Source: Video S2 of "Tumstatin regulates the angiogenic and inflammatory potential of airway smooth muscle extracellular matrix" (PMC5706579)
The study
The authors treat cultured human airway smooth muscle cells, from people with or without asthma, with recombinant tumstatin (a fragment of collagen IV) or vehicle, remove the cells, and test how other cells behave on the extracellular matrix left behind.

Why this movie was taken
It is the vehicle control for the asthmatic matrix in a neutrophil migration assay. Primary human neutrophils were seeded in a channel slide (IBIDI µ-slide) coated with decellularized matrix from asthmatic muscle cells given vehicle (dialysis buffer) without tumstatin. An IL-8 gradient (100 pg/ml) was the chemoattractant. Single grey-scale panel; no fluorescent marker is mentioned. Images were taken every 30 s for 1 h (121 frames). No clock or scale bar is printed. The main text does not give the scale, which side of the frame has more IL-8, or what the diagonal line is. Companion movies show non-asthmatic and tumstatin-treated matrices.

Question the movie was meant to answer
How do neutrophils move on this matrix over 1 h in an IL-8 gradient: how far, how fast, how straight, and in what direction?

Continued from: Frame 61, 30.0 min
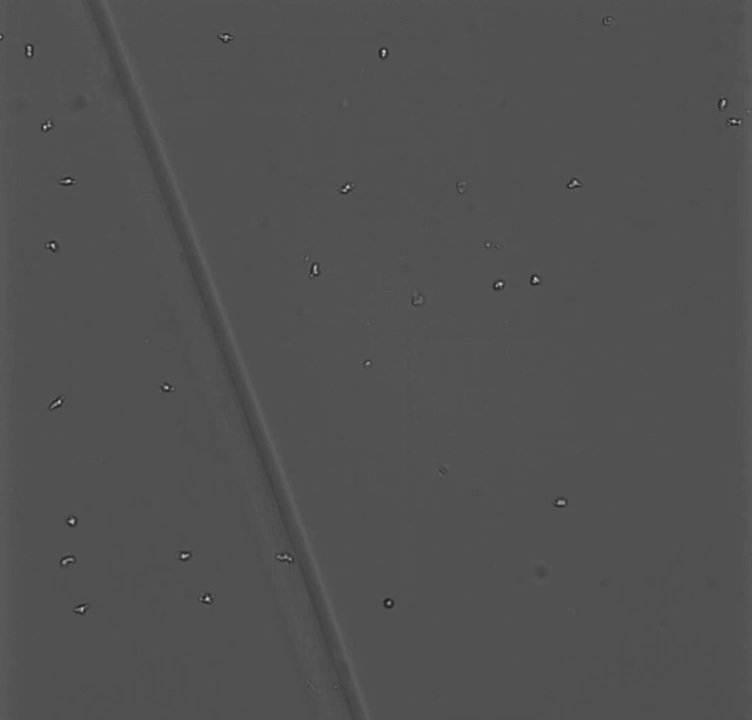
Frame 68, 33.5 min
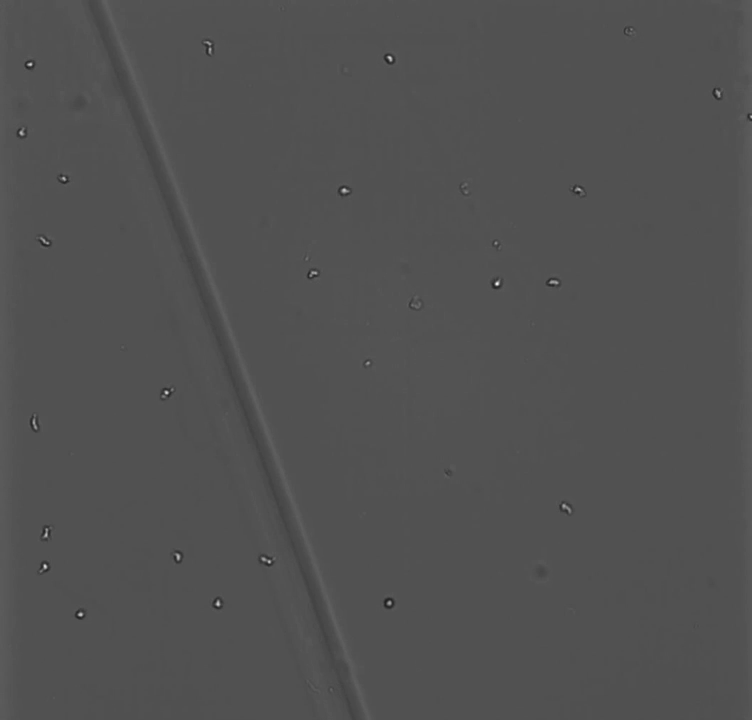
The neutrophils keep remodelling, but their cortical activity often fails to become travel. Near the lower edge on the crowded side, two neighbours advance outward about two body lengths. A drifting speck higher up and nearer mid-field covers about one and a half; as drift strengthens toward the edges, it could still explain most of their gain. A third just below swings its long axis upright by 31 min and then compacts, almost in place. Another near the line stretches at 30.5 min, shortens and forks without net outward movement while that speck slides on outward. Both are probably gripping the matrix while actin fronts form and collapse.

One nearby neutrophil moves nearly a body length toward the line, against the trend, then becomes compact. Across the line, the outermost pair splits: one reaches the field edge while the other edges inward, further weakening leukotriene B4 attraction. In the mid-field pair that nearly touched earlier, one neutrophil elongates and advances over a body length while its neighbour holds its place, so active polarization probably contributes. No shared IL-8 heading appears. The isolated round cell stays put, although it bulges briefly to one side at about 31.5–32.5 min.

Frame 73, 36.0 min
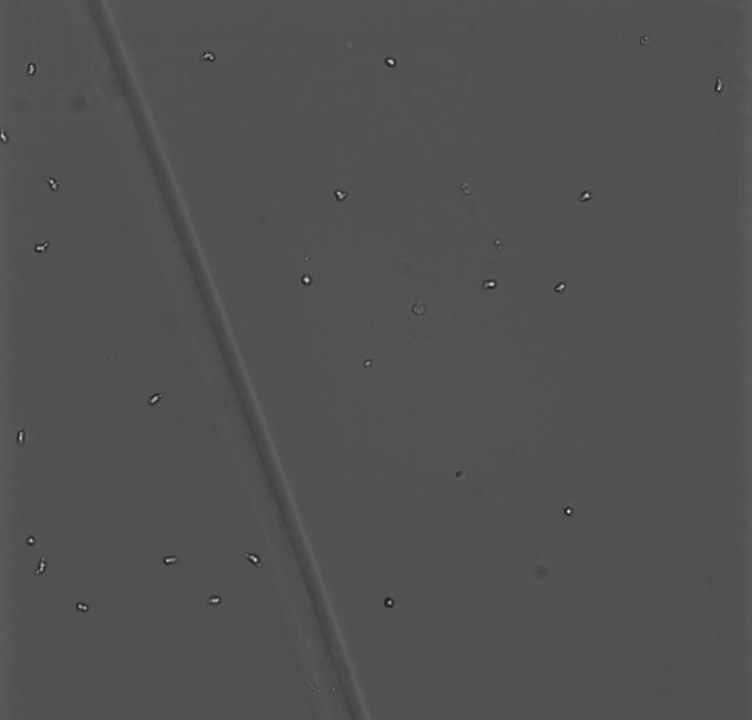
The neutrophils still form and lose fronts faster than they gain ground, and grip again shows where neighbours part. Low on the crowded side, one cell slides outward over a body length and rounds up, while the neighbour just below elongates almost in place and the next cell shifts half a body length upward. All three should feel similar drift, so the latter two are probably holding or pulling on the matrix.

Higher up, a neutrophil stretches until 34.5 min, rounds, then forks, gaining only half a body length; competing actin fronts probably consumed the effort. Another, nearer the line, gains about as much as a passing speck, so its travel is uninformative.

Across the line, a compact neutrophil elongates by 35 min, then edges toward the line as its neighbour moves outward, consistent with polarization preceding active crawling. One faint body there stays still while another drifts over a body length, so faintness alone does not mean loose attachment. No shared IL-8 heading appears.

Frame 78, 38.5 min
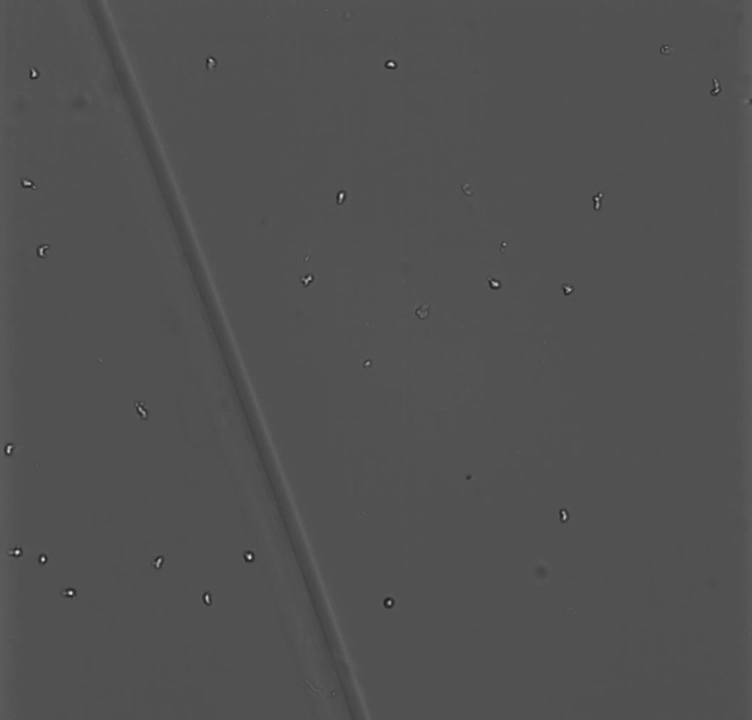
The neutrophils keep grip and polarity under separate control: many rebuild their outlines while holding position. Near the outer edge on the isolated round cell's side, one shortens by 37 min and lengthens again almost in place, while a faint body nearby slides outward well over a body length; it is probably anchored. Closer to the line, a round neutrophil elongates by 37.5 min and becomes multi-pronged by 38.5 min without advancing, probably because competing actin fronts cancel. Lower down, another round cell elongates from about 37 min and edges slightly inward while a mid-field speck drifts outward, suggesting weak active crawling.

Across the line, one neutrophil moves outward about one and a half body lengths while its neighbour reshapes in place, so their adhesion or motility differs. Another forks at 38 min and emerges with its axis turned by roughly a right angle, but its outward gain may include drift. Headings still show no shared IL-8 direction, and the isolated round cell remains unchanged.

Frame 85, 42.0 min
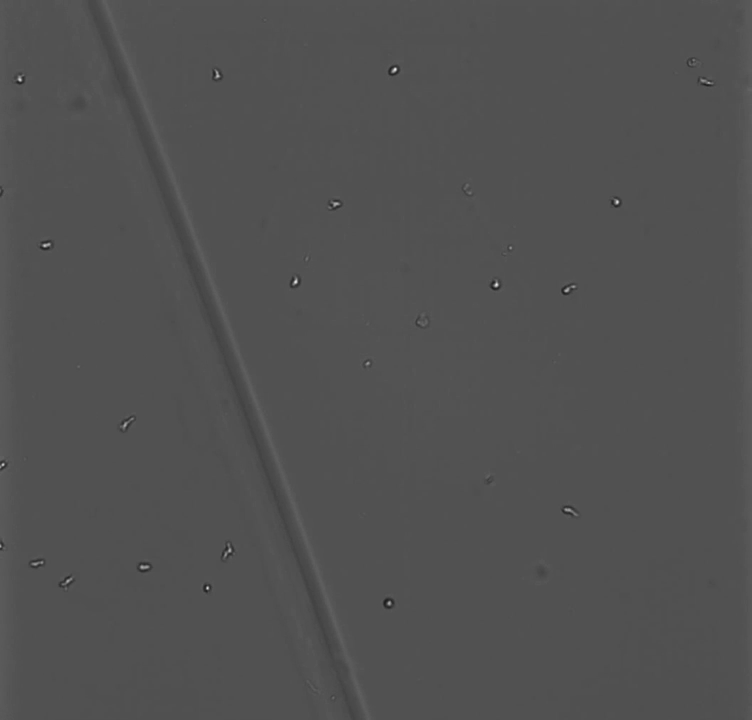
The neutrophils again part company with what drifts past them. On the isolated round cell's side, near the outer edge, a faint ring slides outward about two body lengths while the neutrophil beside it swings from upright to nearly crosswise and edges more than half a body length inward, so it is probably crawling on its own traction. Lower down, another turns its axis and gains little as a dark body drifts well over a body length. A mid-field neutrophil resolves from a four-pronged shape to one axis by 39.5 min, moves nearly a body length toward the line, then shortens, as if one dominant front had won.

Across the line, one neutrophil leaves at the edge while its neighbour reshapes and shifts slightly inward. The cell nearest the line moves outward about as far as a passing speck, so its gain could be passive. Two lower cells move upward instead, one rounding up by 42 min. Headings remain mixed with no evident IL-8 direction, and the isolated round cell stays still.

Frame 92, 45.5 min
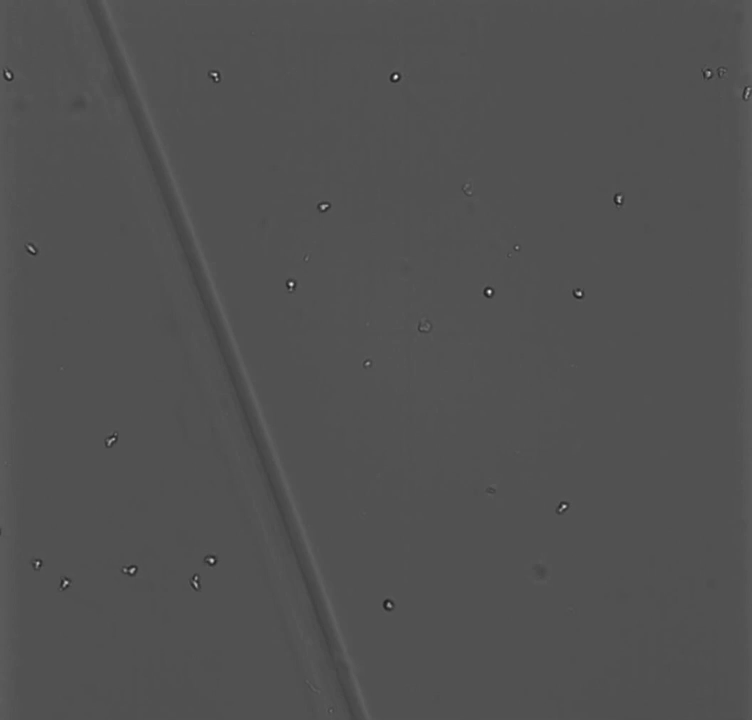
The neutrophils separate clearly from passive drift in this interval. Near the outer edge on the isolated round cell's side, a faint ring meets a neutrophil at about 44 min, overlaps it, and emerges beyond it, further outward, by 45.5 min. The neutrophil lengthens toward the ring at 43.5–44.5 min, then rounds; it shifts only about half a body length, mainly along the edge and not outward, so it is probably anchored, and their contact ended without lasting adhesion or visible engulfment. Another neutrophil enters from beyond that edge, against the drift, which suggests active crawling; it may be the cell lost there some ten minutes earlier.

Nearer mid-field, one cell elongates at 43–44 min, edges inward and then rounds up while a speck close by moves outward. Across the line, two low neutrophils repeatedly change shape with almost no displacement as a speck higher up moves well over a body length. Their neighbour rounds by 42.5 min, then extends on a new axis by 44 min, probably rebuilding its front, but its outward gain could be partly drift. No shared IL-8 heading appears.

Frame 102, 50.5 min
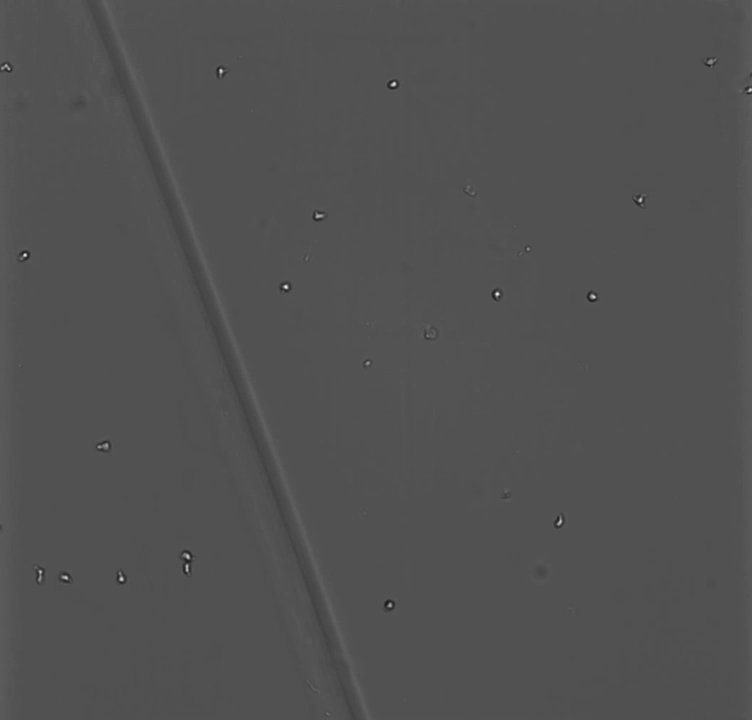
Two neutrophils near the line on the crowded side come together and stay in close contact. The upper one moves outward as the lower climbs toward it; they are almost touching by 46.5 min, change shape side by side, intertwine at 49.5 min and lie end to end at 50.5 min. A chance meeting, leukotriene B4 attraction or brief β2-integrin adhesion could explain this. Uniform drift would not close the gap, so at least one cell probably crawled.

A speck higher on that side slides outward about three body lengths, yet the two outermost low neutrophils gain no outward ground; one slips almost a body length toward the lower edge instead. That cell draws out a long, thin extension at 49 min, then swings upright, probably reorganizing its actin while gripping the matrix.

Across the line, a low neutrophil moves about one body length toward the lower edge and slightly inward as a faint body drifts outward, so it probably has traction. Its neighbours higher up move outward, perhaps passively. No shared IL-8 heading appears, and the isolated round cell stays still.

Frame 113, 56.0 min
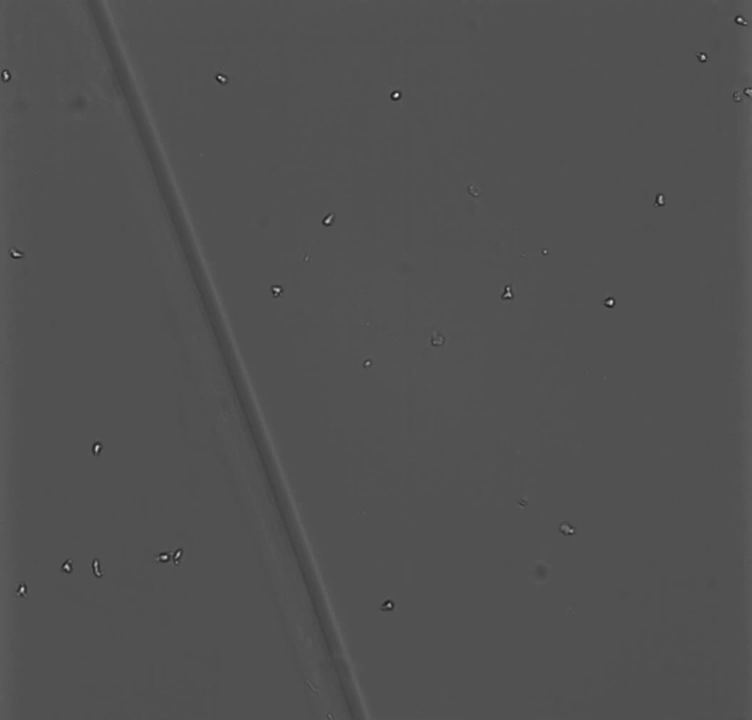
The two neutrophils that met near the line on the crowded side stay in contact throughout, yet each keeps remodelling. They swing from end-to-end to side by side while moving outward, one stretching at 55 min, so adhesion between them or mutual attraction is now likelier than a passing encounter, although drift may carry the pair.

Further out, three low neutrophils part company: the outermost advances about one and a half body lengths outward and down, the middle one reshapes and edges upward, and the third closes on it. Differing grip and active crawling probably explain this better than shared drift.

Across the line, a low neutrophil turns broad and faint between 53 and 54 min and remains so, probably flattening as the earlier cell did; recovery is not yet seen. The isolated round cell shows a small point on one side at 55.5–56 min without moving; this could be a first protrusion or a speck lodged against it. Near the far upper corner, one cell edges inward while a mid-field speck drifts outward; at the edge below it, a neutrophil touches a faint body that appears further in by 55 min. No shared IL-8 heading appears.

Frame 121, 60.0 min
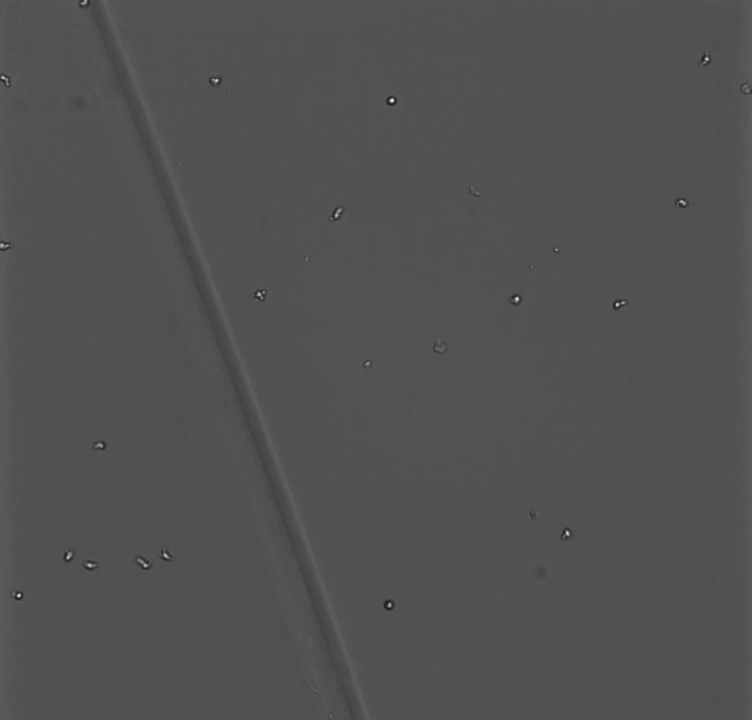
The neutrophils end the hour still remodelling and crawling. On the crowded side, the pair that had stayed in contact begins to part at about 56.5 min and lies nearly a body length apart at 60 min, so lasting adhesion, which I favoured, is now unlikely. The outermost low neutrophil rounds up by 59.5 min.

Across the line, the broad, faint neutrophil narrows at 56.5 min and regains a bright, compact body by about 57 min. Like the earlier cell, it probably flattened briefly and contracted again. The isolated round cell loses its small point without moving; if that was a protrusion, polarization aborted.

Traction is clearest near mid-field, just beyond the line: one neutrophil moves almost a body length inward, against the drift expected there. Its neighbour moves over a body length toward the line, but that is outward and could be passive. At the far edge, a faint body stays put after its neighbouring neutrophil leaves, so it must be held there too.

About half the starting number remains in view after losses at both sides. Mixed headings and probable drift leave no evident IL-8 direction, and uncorrected tracks would overstate outward migration.

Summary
Human neutrophils crawl on matrix left by asthmatic airway smooth muscle, in an IL-8 gradient. From other work, IL-8 receptors bias a Rac-driven actin front, RhoA and myosin contract the rear, and matrix adhesion provides traction. No molecule was imaged here. Many cells were already irregular at 0 min and most were moving by 2.5 min. Cells and freely drifting bodies spread to both sides of mid-field, drifting faster the nearer they were to an edge; neutrophils advanced outward at about half the speed of passive bodies at the same distance, as attached cells in a flow would. Traction was clearest where neighbours disagreed: at 7.5, 18.5, 42 and 45.5 min, cells held still or moved inward while faint bodies or specks slid outward. Cells repeatedly forked, rounded and re-extended, often turning with little progress, as if competing fronts had to resolve, a process shown directly in neutrophil-like cells (PMC10150694). Two cells spread broad and faint, then recovered (23–25.5 and about 53.5–57 min). A pair met at about 46.5 min and parted from 56.5 min. One round cell hardly moved all hour. Cells in view fell from about 41 to 19.

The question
Partly. Sampled each minute, neutrophils covered a median of about one third of a body length per minute (mostly 0.2–0.55), or roughly 3–5 µm/min assuming a 10–15 µm body; the fastest outer cells covered one body length in under 2 min. Four neutrophils starting near mid-field ended about two, four, seven and eleven body lengths away. Net distance was on average 0.7 of path length, ranging from below 0.2 (reorientation in place) to almost 1 (steady outward travel). These values include drift. About four fifths of steps away from mid-field were outward, at nearly the same fraction of local drift on both sides, so no one-sided IL-8 bias was evident, though a weak one cannot be excluded. Drift, cells leaving the field, no scale and an unknown source side prevent firm values for speed, straightness or chemotaxis. This control alone cannot show an effect of asthma or tumstatin.

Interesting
First, drifting bodies diverge from mid-field while some neutrophils resist. In-focus bodies move outward as blurred ones, probably higher up, move inward, so slow recirculating flow is the likeliest cause; I am confident that passive movement contributes, less so about what drives it. Cells in the three companion movies show almost no such divergence, so comparing distance or straightness between movies would mix flow with matrix effects. Tracking inert beads, with and without IL-8, and subtracting local bead motion would test it.

Second, two neutrophils turned broad and faint, then compact again within three to four minutes. This could be reversible spreading followed by actin-myosin contraction; a brief change in height or refractility is possible. The recovery is clear, the mechanism uncertain. Interference reflection imaging with an actin reporter and a membrane-integrity dye, then myosin inhibition, would separate these.

Third, two neutrophils stayed close for about 10 min, remodelling, then separated. Leukotriene B4 signalling or transient β2-integrin adhesion could explain it, but with one such pair, and earlier near-contacts that dissolved, chance is quite possible. Comparing contact durations with simulated tracks, and blocking BLT1 or β2 integrin, would test it.

